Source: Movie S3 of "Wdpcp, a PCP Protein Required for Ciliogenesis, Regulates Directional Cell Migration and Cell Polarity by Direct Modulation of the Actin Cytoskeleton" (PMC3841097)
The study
The authors recovered a mouse line, WdpcpCys40, from a chemical (ethylnitrosourea) mutagenesis screen. It carries a splicing mutation in Wdpcp, the homologue of the Drosophila planar cell polarity effector Fritz. They use it to ask what the gene does in cilia, in cell polarity and in cell movement.

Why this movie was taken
It is part of a set of recordings testing whether Wdpcp matters for motile cilia, in tissues including the embryonic node and the airway. It shows the tracheal airway epithelium of one homozygous mutant fetus near term (the text gives E17.5). One greyscale panel, apparently transmitted light, with no fluorescent marker; the exact imaging method for this movie is not stated. There is no wild-type panel, label, clock or scale bar in the frames seen. The file is 256 by 256 pixels with 966 frames, about half of them distinct, so many are probably repeats. Frame interval and pixel size are not given.

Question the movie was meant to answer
Are there cilia on the tracheal epithelium of the mutant, and what motion, if any, do they show?

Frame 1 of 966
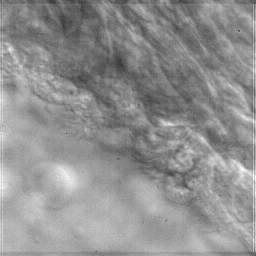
The tracheal wall of this near-term mutant lies at rest as a folded edge of living tissue, and a single frame cannot yet say whether anything on it beats. The epithelium probably forms the granular, lumpy band running diagonally across the field, with streaky connective tissue behind it and the smooth, fluid-filled lumen in front. Without a label, contrast comes from how cells and fibres bend light.

In a normal airway, multiciliated cells dock many basal bodies at their apical surface, and each grows a 9+2 axoneme. Dynein arms slide the microtubule doublets to bend the cilium, and planar polarity aligns the strokes so that mucus moves one way. In mouse trachea these cells appear only late in gestation, so patchy cilia would be expected at this age even without a mutation. In other work, Wdpcp acts with Inturned and Fuzzy at the ciliary base to help cilia assemble. The mutant therefore tests three separate things: whether cilia form, whether they bend, and whether they beat in order.

Fine, hair-like streaks fringe the lumenal edge of the bulging central cells and may be cilia, although membrane folds or mucus strands could look similar. Repeated bending would identify them.

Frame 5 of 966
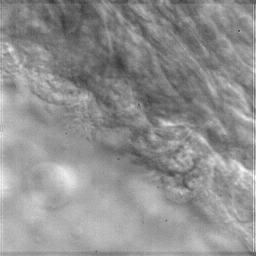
The fringe on the lumenal edge is moving by itself, which makes cilia the likeliest reading of the fine streaks and suggests that this mutant epithelium can build cilia that bend. On the bulging central cells, the separate hair-like streaks shift and gather into a denser dark band along the cell edge. In a second patch farther along the epithelium, coarse lumps give way to finer striations reaching into the lumen. The cell bodies and connective fibres beneath hold still, so drift of the tissue or a focus change cannot explain it.

Dynein-driven sliding of axonemal doublets would produce such fast, local rearrangement. Passive swaying of mucus strands is less likely, but a full return stroke has not yet been seen. The smooth bulge between the two patches changes little, perhaps because it is a non-ciliated cell, as expected in an immature airway. No drifting particle reveals flow, so coordination and stroke direction remain untested.

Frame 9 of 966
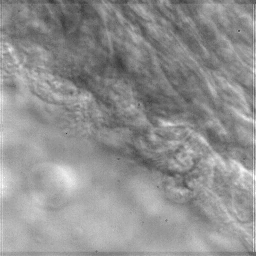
The cilia on this mutant airway are most likely beating, because the two tufts now look like dynein-driven bundles swinging between an extended and a low posture. On the central cells, the hairs at the end away from the smooth bulge first lean toward it, then swing away from it across the lumen and shorten into a splayed brush, and soon only a smooth dark band is left against the apical surface. The neighbouring tuft stretches finer, longer strands into the lumen, then shortens into coarse clumps much like those it started with. That return is the best evidence so far for repeated bending, and passive mucus strands would hardly reverse so quickly over still cell bodies.

Many of the hairs at the far end swing together, so they are probably coupled by the fluid and by similarly oriented basal bodies. This Wdpcp mutation therefore does not abolish motile cilia here, although their number may be reduced and a splicing allele may leave some function. The smooth bulge between the tufts still shows no hairs. Which posture belongs to the power stroke, and whether the tufts push fluid the same way, remains unresolved.

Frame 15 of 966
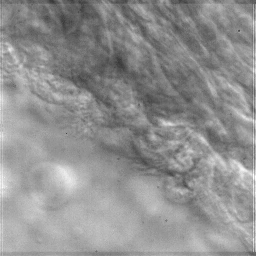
The cilia on the central cells have completed the return movement that was missing, so this mutant tuft is truly beating rather than folding once. They stay pressed in the dark band for much of the interval, then by its end stand apart as fine, nearly parallel hairs reaching into the lumen and leaning toward the neighbouring tuft. The cell bodies hold still, so the cilia drive the change.

In motile axonemes generally, dynein activity switches between opposite sets of doublets to bend a cilium one way and then back. A similar switch probably works here without normal Wdpcp. The shared lean suggests that cilia within this tuft have roughly aligned basal bodies, but it says nothing about alignment between cells.

The neighbouring tuft only reshuffles its clumps and short striations, so its phase is unclear; its cilia may beat partly toward the viewer. The smooth bulge between them remains bare. Without a timescale or drifting particles, beat frequency, power stroke and transport remain unknown.

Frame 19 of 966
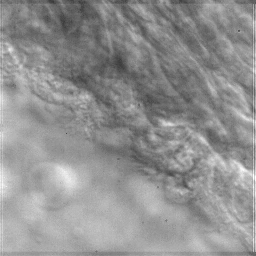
The central tuft is moving into another part of its beat, and its cilia do not all move at once. The long hairs at the end away from the smooth bulge, which were already free of the surface, begin to swing away from it, shortening and splaying as they go. The smooth dark band nearer the bulge only now breaks into short, parallel streaks, so those cilia lift later. This qualifies my earlier remark that many cilia swing together: that holds for the far end, not for the whole tuft. The two ends may share one beat with a delay, as fluid coupling produces in metachronal waves of other ciliated epithelia, or they may belong to separate cells, each with its own rhythm. One interval cannot tell these apart.

The neighbouring tuft shifts its lumenal strands slightly toward the bulge and the central tuft, supporting active motion there too. Two tufts leaning toward each other might mean mismatched polarity, or simply different beat phases, so this does not show a Wdpcp polarity defect. The bulge stays bare and still.

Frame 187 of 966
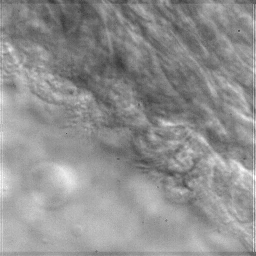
The mutant cilia keep beating with little change in the tissue, so this is sustained motility rather than a brief twitch. Their dynein arms must still have ATP, and their axonemes still reverse their bends.

On the central cells away from the bulge, one beat takes about 17 frames. Parallel hairs lean toward the smooth bulge, swing away from it across the lumen as they shorten and splay, leave only a smooth dark band along the apical surface for a short part of the beat, then rise again as separate hairs. Airway cilia generally have an uneven cycle, with an extended effective stroke and a recovery nearer the surface. The extended swing is therefore probably the effective stroke, but no flow yet confirms it.

The neighbouring tuft swings its strands toward the bulge and away again about once per central beat, a little faster, at roughly 15 frames per swing. Two multiciliated cells with their own rhythms would do this, so a Wdpcp-specific defect cannot be inferred without a wild type. The bulge remains bare, supporting a non-ciliated cell. Since the first beats a small lumenal body has stepped slightly toward the epithelium, while larger ones stayed put.

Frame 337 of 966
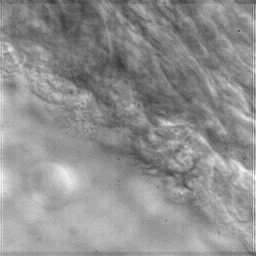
The mutant epithelium is still beating many cycles later with its structure intact, so the axonemes keep reversing their bends and the ciliated cells show no sign of running down. On the central cells away from the bulge, hairs lean toward it and stay distinct through the first part of this cycle, then give way to a continuous dark band along the apical edge, and reappear first at the end away from the bulge. The beat still takes about 17 frames, so dynein switching in these cells is regular.

The cilia of the same tuft nearest the bulge beat more slowly, about once in 20 frames, so the two ends keep sliding in and out of step. The staggered rise is therefore not a fixed delay or a metachronal wave. The tuft probably spans two cells, each with its own pacing and too weakly coupled by fluid to lock together.

The neighbouring tuft reaches its strands toward the bulge about every 15 frames, only slightly faster than the central one. Large blurred bodies in the lumen stay in place, but they may be attached or far from the cilia, so transport remains untested.

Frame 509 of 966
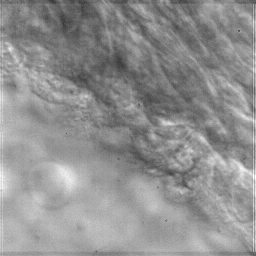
The mutant cilia still beat through a comparable cycle, and the ciliated cells, bare bulge and connective tissue keep their shape. Sustained motility this long means that axonemal dynein still drives bending and that basal bodies stay anchored well enough to bear repeated load.

On the central cells, cilia begin as separate hairs leaning toward the bulge. Those nearest the bulge line up for a moment with the dark strip beneath it, but that strip is mostly the bulge's own edge. The hairs farther away splay and shorten as they withdraw, and a few faint strands at the far end then point away from the bulge, so the tuft swings across its base rather than only folding down. The hairs then rise again, nearly parallel. This extended swing goes away from the bulge in beat after beat, so the cilia at that end probably share one basal body orientation.

The neighbouring tuft keeps shifting its strands and clumps, still at about 15 frames per swing. Large blurred lumenal bodies remain in place, but a small one has begun creeping toward the epithelium. It may be carried by weak flow or mucus, or be settling, so beating is clear but effective mucus transport is not shown.

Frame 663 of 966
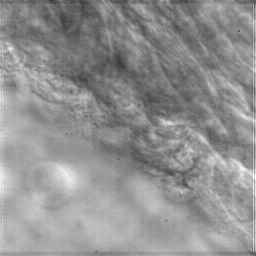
The mutant tufts keep beating with no visible decline, and the epithelium, bare bulge and underlying fibres hold their shape, so axonemes and their basal anchors are still withstanding repeated bending. On the central cells away from the bulge, cilia again start as separate hairs leaning toward it, swing away across the lumen while they shorten and splay, then leave a smooth band along the apical surface before rising as nearly parallel hairs. The recurrence of this order, still about every 17 frames, argues for a regular bend cycle rather than erratic twitching, although it cannot show that the stroke is normal.

The neighbouring tuft passes from fine strands to coarse clumps, and midway through the central beat its strands radiate from a common centre. We are probably looking partly down onto these cilia, so their apparent leaning is an unreliable guide to polarity. Splayed basal body orientations could also produce this fan. Their rhythm stays only slightly faster than the central one. The large lumenal bodies have not moved on, and the small one creeps a little farther toward the epithelium before slowing, so transport is still not shown.

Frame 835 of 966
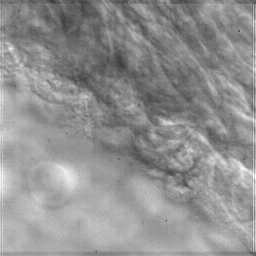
The mutant airway cilia are still beating late in the recording, with the tissue state unchanged: the ciliated cells, bare bulge and connective fibres keep their form. Loss of normal Wdpcp function therefore leaves these cells with cilia that form and keep reversing their bends, which means working axonemal dynein and well-anchored basal bodies.

On the central cells, the cilia merge into a smooth dark band along the apical edge, rise as separate short hairs later in the beat, then gather low again. The neighbouring tuft alternates between a splayed fan and a narrow column reaching down beside the bulge. The column returns after about 15 frames, against 17 for the far end of the central tuft and about 20 for its near end, so neighbouring groups of cilia each keep their own rhythm.

Weaker rhythmic motion also appears farther along the wall on both sides and at out-of-focus spots in the lumen, probably more cilia lying above or below the focal plane. Motile cilia are therefore not confined to these two tufts. Large lumenal bodies stay put, leaving transport untested, and without a wild type, subtler defects in number, waveform or polarity remain possible.

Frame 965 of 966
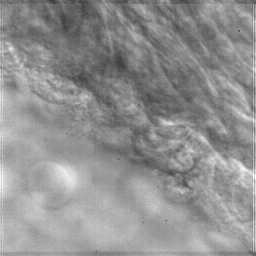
The mutant airway cilia are still beating as the recording ends, so this near-term epithelium has built motile cilia and kept them working throughout, with no loss of stroke strength. On the central cells, short separate hairs lift from the apical edge and lean toward the bulge. They sink back into a smooth band, splay again into the lumen at the end away from the bulge, then gather low. That is the same swing, leaning toward the bulge and ending away from it, as in earlier beats. The neighbouring tuft goes from a narrow column to a fan, to coarse clumps beside the bulge, and back to a loose fan, so the two tufts remain out of step, as expected if each has its own rhythm.

Axonemal dynein and basal anchoring therefore do not need normal Wdpcp here, although a splicing mutation may leave some residual function. Wdpcp may matter more for other cilia, or for the number and orientation of these. The large lumenal bodies have not moved on, and the small one has crept only about its own width over the whole recording. Cilia and beating are established, but normal frequency, polarity and mucus transport are not.

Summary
The airway epithelium of this mutant fetus carries motile cilia in at least two clear tufts, separated by a bare, probably non-ciliated bulging cell, with weaker rhythmic motion elsewhere along the wall and in the lumen that is probably more cilia out of focus. In motile cilia generally, axonemal dyneins slide microtubule doublets, and basal bodies anchor and orient the stroke. The central tuft left its smooth apical band and stood up as separate, nearly parallel hairs by frame 15, completing a return movement, and it repeated this to the end. At its end away from the bulge, about 54 regular beats of some 17 frames each were completed, with the extended hairs always swinging away from the bulge. The end nearest the bulge beat about once in 20 frames, and the neighbouring tuft about once in 15 where its strands reach beside the bulge, shifting between strands, clumps, a fan and a narrow column. These groups drifted through all phases relative to each other. Tissue shape held throughout, and stroke strength did not decline.

Large blurred lumenal bodies stayed in place. One small body stepped toward the epithelium near frame 97, crept farther from about frame 386 and slowed after about frame 600, moving about its own width in all. No real times are available.

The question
Yes: the mutant tracheal epithelium has cilia, and they beat actively and repeatedly. The movie answers this part clearly. Separate hairs on the central cells at frames 15 and 187, alternating with the smooth apical band, show the two postures over still cell bodies. The kind of motion is answered only partly. It is regular back-and-forth bending with a shared lean and a consistent direction of extended swing at one end of the central tuft. That swing is probably the effective stroke, but no flow confirms it. Frequency in hertz, polarity between cells and mucus transport are not established. Without a wild type, the movie cannot show that cilia number or waveform is normal, and the splicing allele may retain some function.

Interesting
1. Adjacent groups of cilia keep different rhythms, about 15, 17 and 20 frames per beat, and never lock together. Separate cells with weak fluid coupling, in an immature airway, could explain this without any defect; poor alignment in the mutant could too. I am confident about the differing rhythms but not the cause. High-speed recording with per-cell frequency analysis, beside wild-type littermates, would test it.

2. A small lumenal body creeps slowly toward the epithelium while the tissue and larger bodies stay nearly fixed. Weak net flow, creeping mucus or settling could cause this. The movement is certain, but its link to cilia is a guess. Tracer beads, with beating reversibly slowed by cooling, would separate these.

3. Strands in the neighbouring tuft fan out from a common centre shortly before frame 663. This could reflect splayed basal body orientations, or simply a partly end-on view of a normal tuft. My confidence in a polarity defect is low. Staining basal feet and rootlets, or electron microscopy of basal body orientation, in mutant and wild type would decide.

